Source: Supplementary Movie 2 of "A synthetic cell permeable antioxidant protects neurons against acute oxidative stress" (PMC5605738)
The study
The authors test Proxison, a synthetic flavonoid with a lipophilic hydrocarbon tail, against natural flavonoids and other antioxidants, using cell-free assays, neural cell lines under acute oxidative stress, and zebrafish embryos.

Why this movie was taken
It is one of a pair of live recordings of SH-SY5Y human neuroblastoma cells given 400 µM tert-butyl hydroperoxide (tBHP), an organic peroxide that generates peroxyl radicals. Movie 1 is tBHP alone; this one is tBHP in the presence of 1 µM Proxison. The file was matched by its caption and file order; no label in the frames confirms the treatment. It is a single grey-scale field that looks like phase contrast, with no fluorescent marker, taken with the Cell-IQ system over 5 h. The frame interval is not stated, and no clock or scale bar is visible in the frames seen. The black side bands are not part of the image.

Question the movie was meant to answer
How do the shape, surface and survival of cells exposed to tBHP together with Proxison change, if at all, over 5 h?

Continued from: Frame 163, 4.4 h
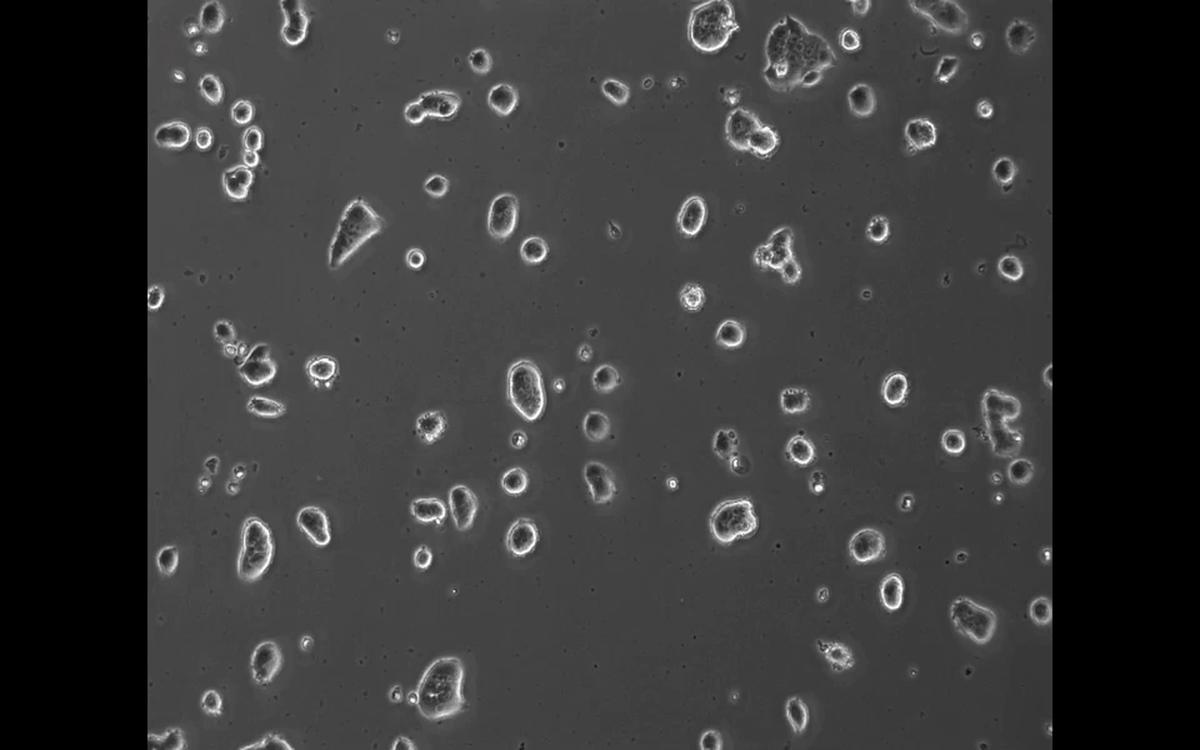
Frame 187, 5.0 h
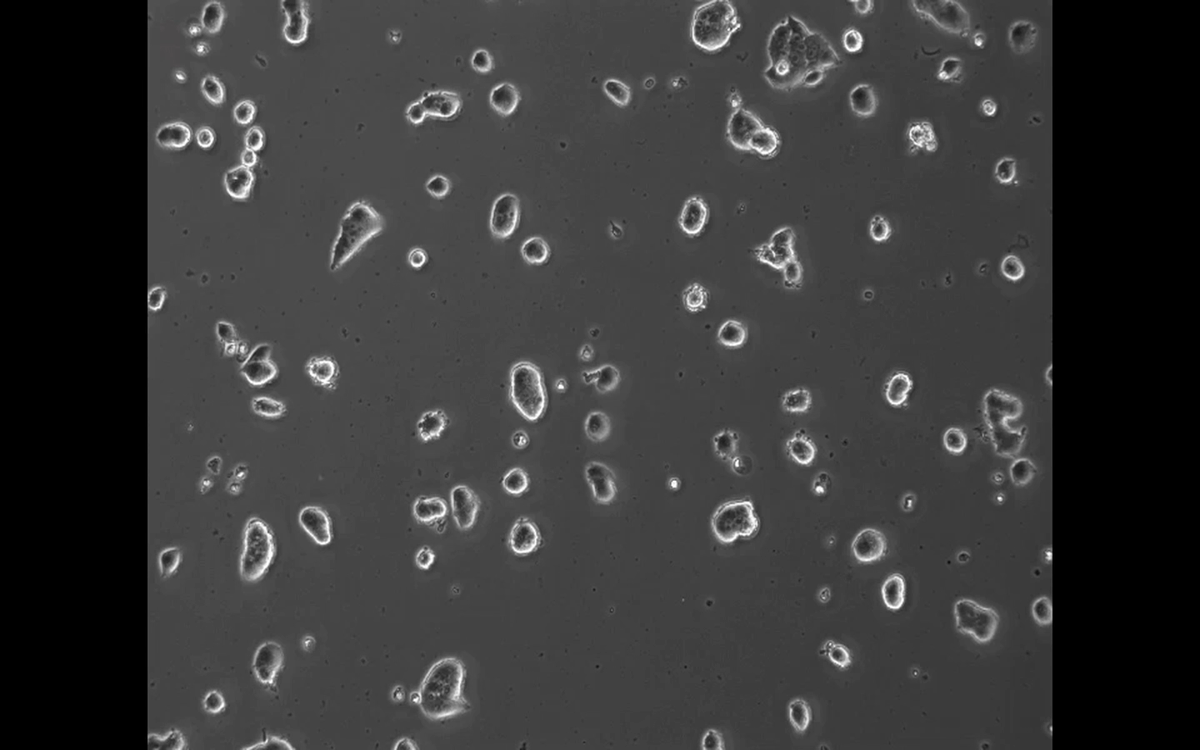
The cells end the recording still able to extend protrusions, but one now looks close to breaking up. It is the same cell that became a lobed cluster at 0.2 h and recovered by 0.6 h: it abruptly turns into a compact cluster of bright lobes. Apoptosis-like fragmentation is plausible, since in other oxidant-treated neuronal cells caspase-3 and ROCK1 drive myosin contraction (PMC5348499), although its own earlier recovery means reversible blebbing is not excluded. The rounded cell below the tapering one, now about a quarter smaller than at the start, also renews its marginal knobs.

Elsewhere cells still build outward. The cluster near the upper edge is about a fifth larger than at the start, with pointed corners and clearer internal boundaries. A smooth disc beside the central oval sends out a blunt, branched-looking process, the large lower cell regains a pointed corner, and the three-armed group's knobbed arm becomes tapered. An oval near that group gains knobs. These changes share one image step, so their speeds are unknown.

The tapering cell stays attached but has lost about 16% of its length and 14% of its area since the start. In the tBHP-only recording nearly every larger body ends as pale balloons around a shrunken core with little halo; none does here. That contrast fits Proxison limiting membrane failure, but with one field each, no untreated culture and no viability dye it does not prove it.

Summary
SH-SY5Y cells balance cortical actomyosin tension against adhesion, and tBHP probably disturbs this by oxidising membrane lipids, thiols and mitochondria. At 0 h many cells are already rounded and knobbed. By 0.2–0.6 h knobs turn over, the three-armed group shortens its pointed arm, and a two-lobed cell becomes a lobed cluster and then compacts again. Meanwhile the large cluster near the upper edge spreads, pointed at 0.6 h and polygonal by 1.0 h.

The central oval body creases at 1.5 h, carries two large round lobes by 2.2 h and is smooth again by about 2.7 h. The large lower cell is lobed at 2.2 h, bean-shaped by 3.0 h and pointed again at 5.0 h. Such reversals imply a working cytoskeleton and remaining ATP. Other cells slowly contract: the tapering cell stays attached but loses about 14% of its area, an oval above the lower right of the field about a third from 1.5 h, and the three-armed group about 15% by 2.2 h. The cell that recovered at 0.6 h ends as a bright lobed cluster.

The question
Largely, for shape and surface. Blebs and lobes form and withdraw, a few cells shrink, and others spread or extend processes. Some margins become smooth, but an overall decline in blebbing could not be shown. Only 13 distinct images, about 0.4 h apart, span the 5 h, so single bleb cycles of a minute or two are not followed.

Survival is answered only indirectly. The number of larger bodies is steady, but it is also steady in the tBHP-only movie, where they are plainly collapsing, so persistence alone does not show survival. Form does separate the two. With tBHP alone a few cells balloon by about 1.3 h, and by 5 h nearly every larger body is a set of pale balloons with little halo; typical rim brightness falls by about 40%. Here it does not fall and no cell balloons that way. This supports strong protection from membrane failure within 5 h. One field per treatment, no untreated culture and no death dye leave its size and cause unproven, and one or two cells may be dying at the end.

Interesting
The central oval body's two round lobes appear and merge over roughly an hour. Blebs in other cells retract in 1–2 min (PMC4632591), so division or rounding of cells within a cluster may explain this better. I am sure of the reversal and not of the cause. Nuclear and membrane labels, imaged every 10–20 s, would decide.

The upper cluster spreads by about a fifth, mostly in the first 2–3 h, while single cells beside it contract. Contact or shared antioxidant capacity might help it. The spreading is measured; the reason is a guess. Cadherin labels and glutathione measurements in single and clustered cells would test it.

The tBHP-only balloons resemble osmotic swelling. In ferroptosis, lipid peroxidation collapses cation gradients and cells swell and rupture (PMC11283900). A chain-breaking flavonoid in the membrane could stop that step while leaving small, actomyosin-driven blebs, as seen here. The contrast is clear, the mechanism a guess. C11-BODIPY with a death dye, and ferrostatin-1 or a caspase inhibitor in place of Proxison, would separate the routes.

